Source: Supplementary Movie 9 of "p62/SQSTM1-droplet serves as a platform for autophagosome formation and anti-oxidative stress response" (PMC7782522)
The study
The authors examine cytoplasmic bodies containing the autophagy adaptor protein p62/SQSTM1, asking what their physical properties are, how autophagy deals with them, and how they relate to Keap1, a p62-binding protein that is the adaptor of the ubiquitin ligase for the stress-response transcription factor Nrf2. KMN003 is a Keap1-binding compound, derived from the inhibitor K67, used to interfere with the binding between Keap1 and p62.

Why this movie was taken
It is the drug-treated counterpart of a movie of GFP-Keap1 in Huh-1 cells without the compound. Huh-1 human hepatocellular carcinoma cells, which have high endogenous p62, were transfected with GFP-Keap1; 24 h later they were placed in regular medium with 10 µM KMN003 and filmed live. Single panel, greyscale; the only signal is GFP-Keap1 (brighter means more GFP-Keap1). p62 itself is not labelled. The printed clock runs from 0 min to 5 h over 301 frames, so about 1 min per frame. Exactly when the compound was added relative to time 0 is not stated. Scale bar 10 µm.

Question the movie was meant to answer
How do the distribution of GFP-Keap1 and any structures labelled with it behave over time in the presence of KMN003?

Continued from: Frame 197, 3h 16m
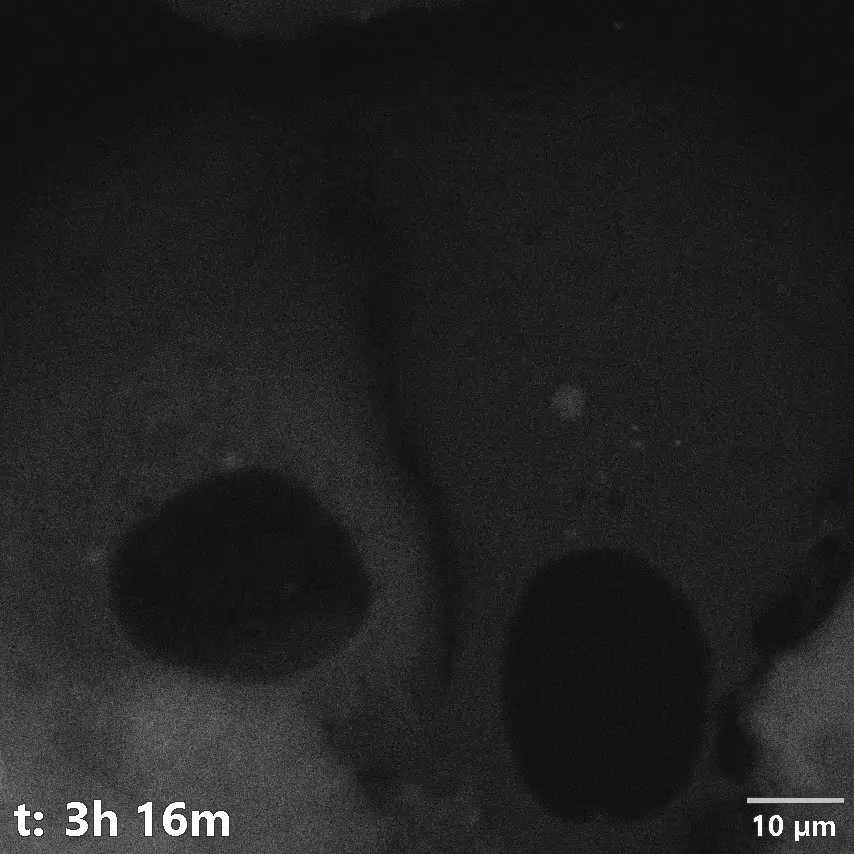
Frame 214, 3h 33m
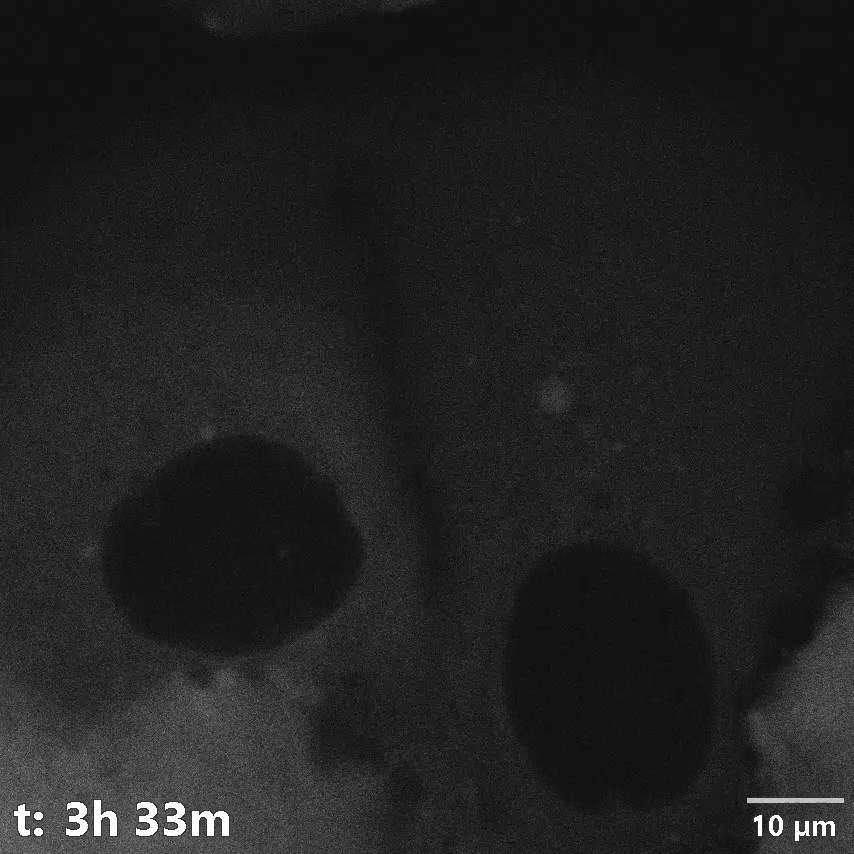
Keap1 loss from the left cell's two perinuclear bodies slows to near a plateau. Both remain faint but recognisable patches beside the nucleus, with no fading beyond their flicker. A small Keap1 fraction may still be retained, for instance by a crowded p62 scaffold despite KMN003, but signals this weak could hide slow further loss.

The left nucleus shifts about 3 µm. Relative to it, both patches move slightly round the rim in the same direction while staying about 17 µm apart. This suggests that the perinuclear cytoplasm turns modestly, probably with the nucleus. A very faint speck inside the nuclear outline also follows it; a cytoplasmic infolding could explain this without Keap1 import.

The right cell's 4 µm body keeps its size and dim Keap1 enrichment, while most tiny specks nearby disappear, through further loss or leaving focus. New Keap1-poor spots open beneath the left nucleus, probably vesicles or gaps along the neighbouring cell; the paler patch between them is not clearly a new body.

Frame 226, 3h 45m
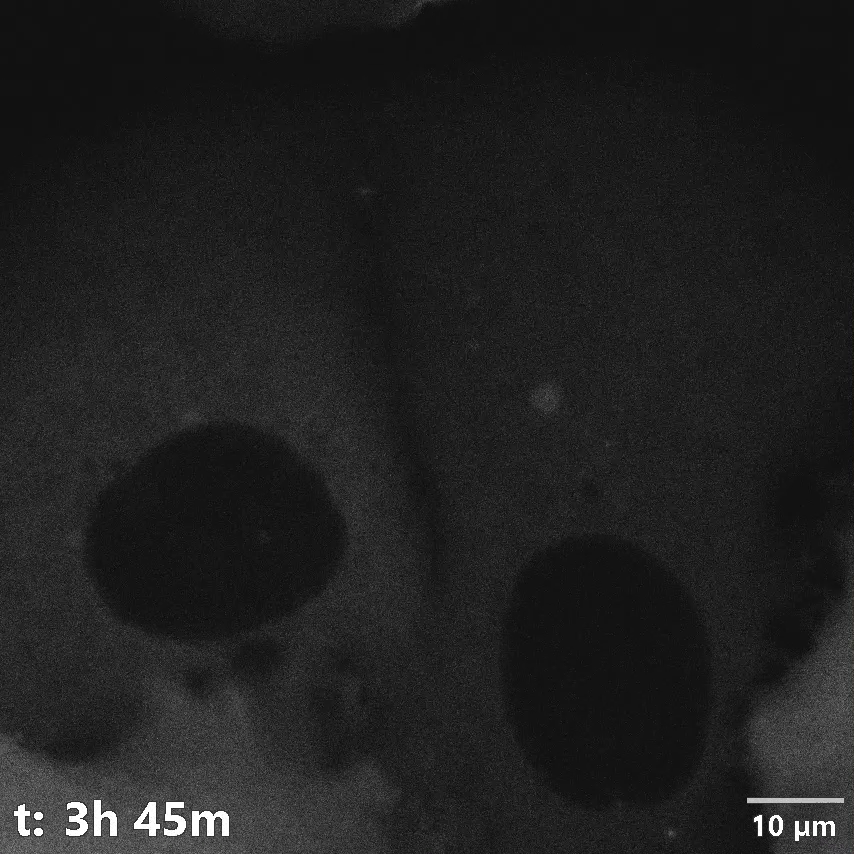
Keap1 loss continues faintly in the left cell while the right cell's body holds. The left cell's two perinuclear patches flicker, fading and returning within minutes, but averaged over several frames each loses about a quarter of its small remaining enrichment and ends roughly one and a half times as bright as the cytosol. The right cell's body, nearly 4 µm wide, keeps its size and dim Keap1 enrichment. This fits most of the releasable Keap1 having already left the left cell's bodies, with the rest still escaping slowly, though unlabelled p62 leaves the state of their scaffold a guess.

The left nucleus shifts about 2 µm, and both patches and the speck inside its outline travel with it. The speck keeps its place throughout, so it is anchored to the nucleus, perhaps in a cytoplasmic infolding.

Beneath that nucleus, the brighter neighbouring cell's margin recedes as Keap1-free areas widen along it. This favours gaps between the cells over vesicles for at least some of those spots, and the pale patch noted earlier was probably the neighbour's edge.

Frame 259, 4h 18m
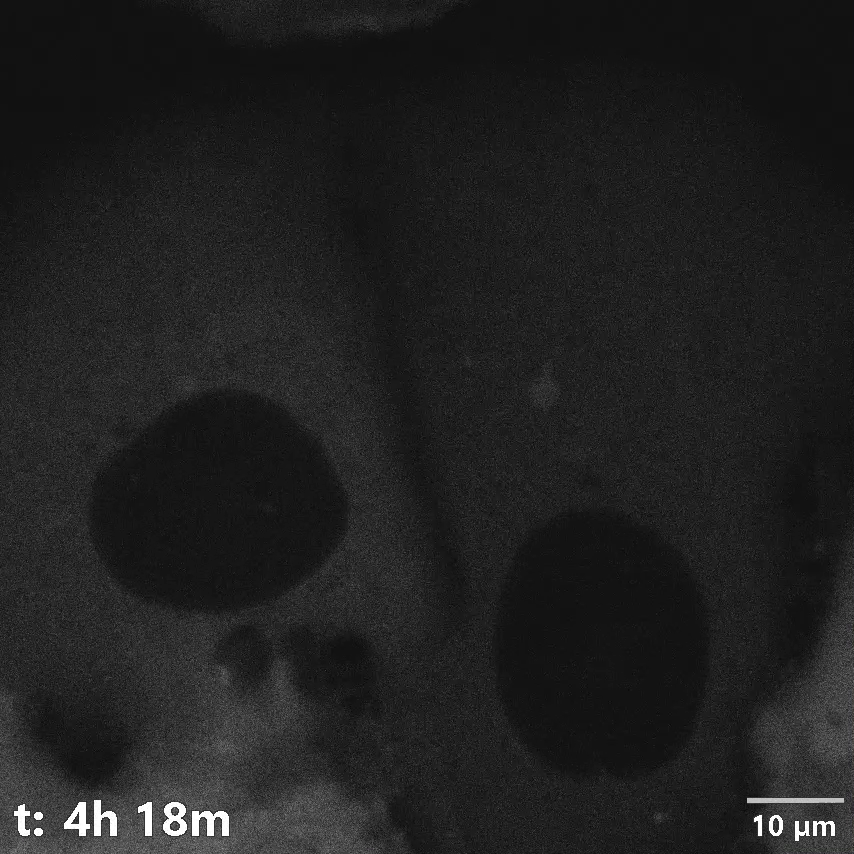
The last well-defined Keap1 body now joins the slow loss: the right cell's body dims only slightly until about 3 h 56 min, then loses roughly a third of its enrichment by 4 h 18 min. It keeps its width, close to 4 µm at its faint edge, so Keap1 again thins out within a body of unchanged size rather than the body shrinking. That fits release from a persisting scaffold, probably p62, better than piecemeal removal of the body. Its earlier stability therefore probably reflected slower release rather than a permanently retained Keap1 fraction. From about 4 h 8 min one or more faint points touch its edge on changing sides, giving it an irregular outline at the end; this could be passing contact with small bodies, and neither fusion nor budding is established.

The left cell's patches fade to barely above the cytosol. Both nuclei shift about 3 µm the same way and stay free of Keap1; the speck within the left outline moves with its nucleus, whereas the right cell's body lags behind.

Beneath the left nucleus, Keap1-free areas enlarge into rounded lobes with the neighbour's bright margin fluctuating between them. Their shape revives vacuoles as an alternative to intercellular gaps.

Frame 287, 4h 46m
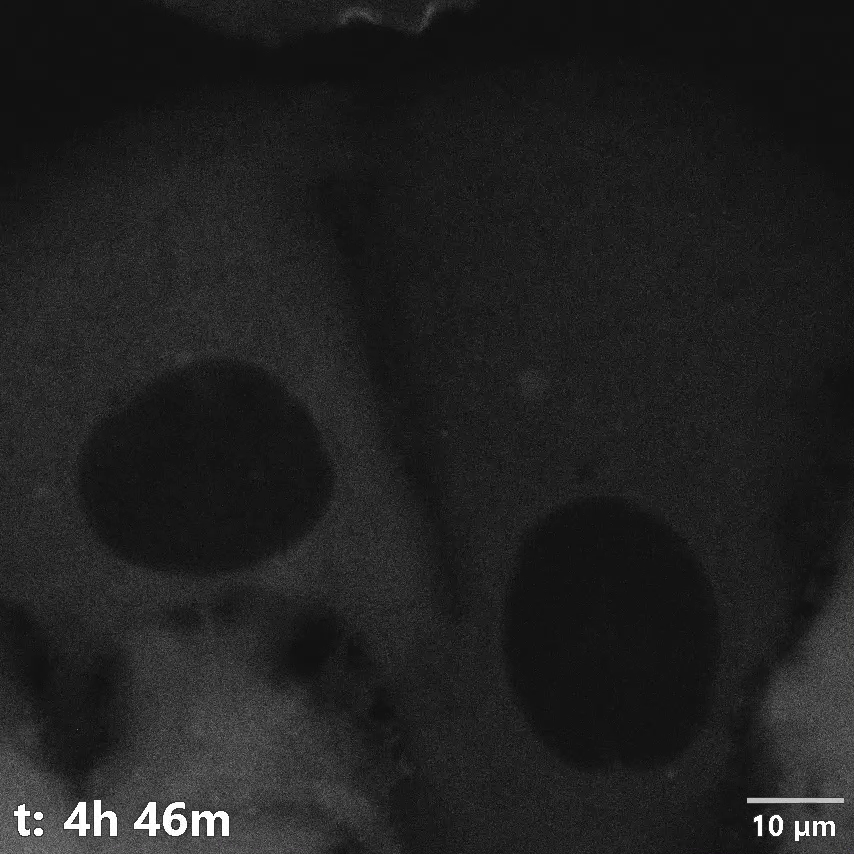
Keap1 enrichment keeps fading slowly, but nothing disappears outright. The right cell's body dims a little more while keeping its width. Its outline is round again by about 4 h 20 min, as the faint point that was touching it is gone; a separate point lies clear of it at 4 h 23 min and moves farther off. If that is the same point, the two touched without merging, though coalescence of one point and passage of another cannot be excluded. Loss of Keap1 from a remaining scaffold, probably p62-rich, still fits better than removal of the whole body.

The left cell's two patches persist barely above cytosolic level and follow their nucleus as it shifts about 4 µm. Both nuclei still exclude Keap1.

Beneath the left nucleus, the rounded Keap1-free lobes rearrange within several minutes and end up bordering the neighbour's bright cytoplasm, which broadens there. A mobile cell edge enclosing changing gaps explains this better than the vacuoles the last note revived, though vacuoles are not excluded.

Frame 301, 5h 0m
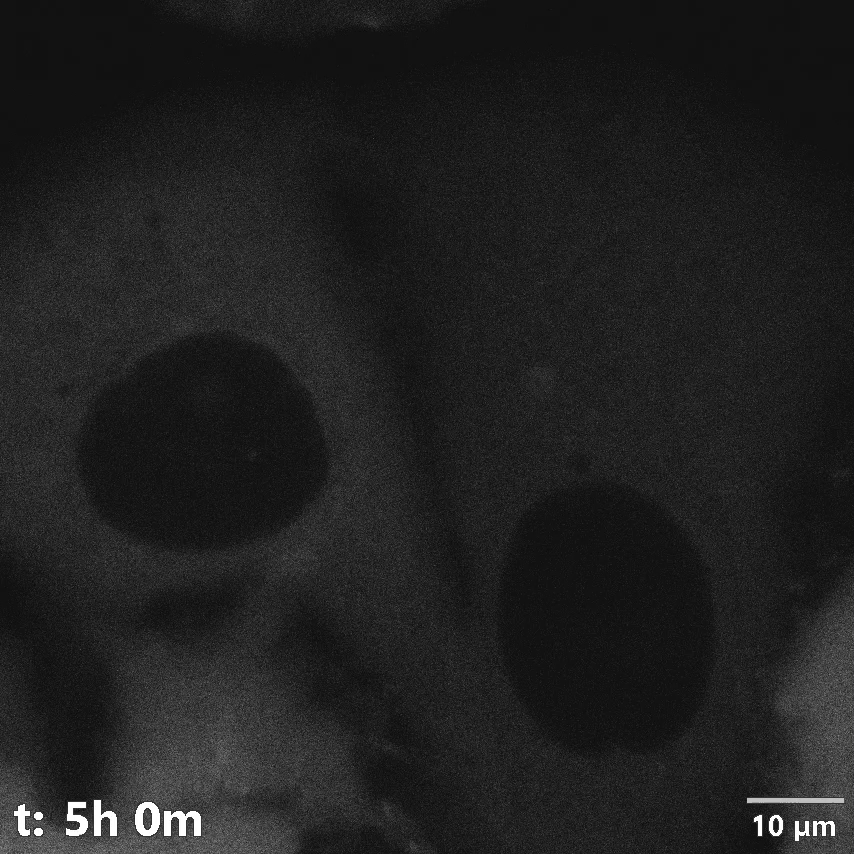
Keap1 ends the movie spread almost evenly through the cytosol, with only small remnants of its enrichment in bodies. The right cell's last body fades a little further but keeps its width, and still stands clearly above the cytosol, at somewhat under twice its level. The left cell's two patches are hard to make out in the final frame alone, yet over the last few minutes each remains about a quarter brighter than the cytosol beside its nucleus. Over five hours the bodies mostly dimmed in place, no bright new ones formed, and cytosolic GFP-Keap1 did not fall, so bleaching alone does not explain the loss. This fits KMN003 releasing Keap1 from p62, but unlabelled p62 could have remained behind or dispersed too. In Huh-1 cells the parent compound K67 frees Keap1 from phosphorylated p62 and promotes Nrf2 ubiquitination [PMC4931237]; this movie does not test that.

Both nuclei still exclude Keap1, and the speck within the left one moves with it. Beneath that nucleus, separate Keap1-free spots give way to one elongated cleft along the neighbour's margin, further favouring an intercellular gap over vacuoles.

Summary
Keap1 partitions between the cytosol and condensed bodies, where p62 probably holds it by direct binding. KMN003 targets that binding. At 0 min, each of two Huh-1 cells holds two bright GFP-Keap1 bodies near its nucleus, the largest about 3 µm across. Keap1 enrichment is already falling clearly by 10 min, although display clipping hides part of the early loss, and then halves about every 50 min in the three larger bodies until about 2 h. The right cell's smaller body touches its partner by about 1 h 8 min and appears to merge with it over about ten minutes. The resulting body appears to break into faint specks between about 2 h 45 min and 2 h 50 min. By 3 h 16 min the left pair is below twice the cytosolic level. A dim 4 µm body, which came into focus only during the second and third hours, persists longest and fades mainly after 3 h 56 min without shrinking. At 5 h, Keap1 is almost evenly cytosolic, with faint remnants, and still excluded from nuclei. Gradual release from a p62 scaffold fits best, but dissolution or autophagic removal of scaffold remains possible.

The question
With KMN003 present, GFP-Keap1 loses nearly all its enrichment in bodies over five hours and remains in the cytosol. The movie answers this descriptive question clearly: compare 0 min, 45 min, 2 h 15 min, 3 h 45 min and 5 h. Bodies mostly dim in place and no bright new ones form, while cytosolic signal does not fall, which argues strongly against bleaching alone. In the companion untreated movie, filmed at the same rate, bodies in one cell stay at the top of the display range and about 2 µm across for six hours, and bright bodies persist in its neighbour despite dividing and moving. That supports a drug effect, though it is one field per condition. The movie answers the mechanism only partly. In earlier work without drug, Keap1 in bodies fell to roughly 58 to 72% within 30 min of bleaching most of the cell [PMC10350833], so the rate here is what blocked rebinding could produce. Without labelled p62 or a known addition time, the frames cannot show whether p62 bodies survive.

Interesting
1. The right cell's bodies appear to fuse slowly near 1 h 10 min, and their product appears to split near 2 h 48 min. An untreated body also divides in the companion movie, so these are probably ordinary behaviours of a viscous condensate. A companion bleaching movie agrees that Keap1 moves within a body: a bleached spot half fills in about a minute and mostly fills by six. Confidence is moderate, because overlap at different depths could mimic either event. Three-dimensional imaging with labelled p62 would test it.

2. Small Keap1-poor spots lie near the former sites of perinuclear bodies, above the right nucleus at 3 h 45 min and 5 h and beside the left nucleus at 5 h. Similar spots already lie beside bodies that are still bright, and the one near the right nucleus can be followed from about 2 h 25 min, so they are probably separate vesicles or lipid droplets rather than emptied p62 scaffolds. Confidence is moderate, because their contents are unlabelled. Live p62, lysosome and lipid markers, or correlative electron microscopy, would distinguish these.

3. The left cell's bodies largely travel with its nucleus, yet slide along its rim. Perinuclear cytoskeleton may confine them loosely. Confidence is fairly high for the co-movement, low for the cause. Tracking bodies and nuclei in three dimensions while disrupting microtubules, vimentin or actin would test it.

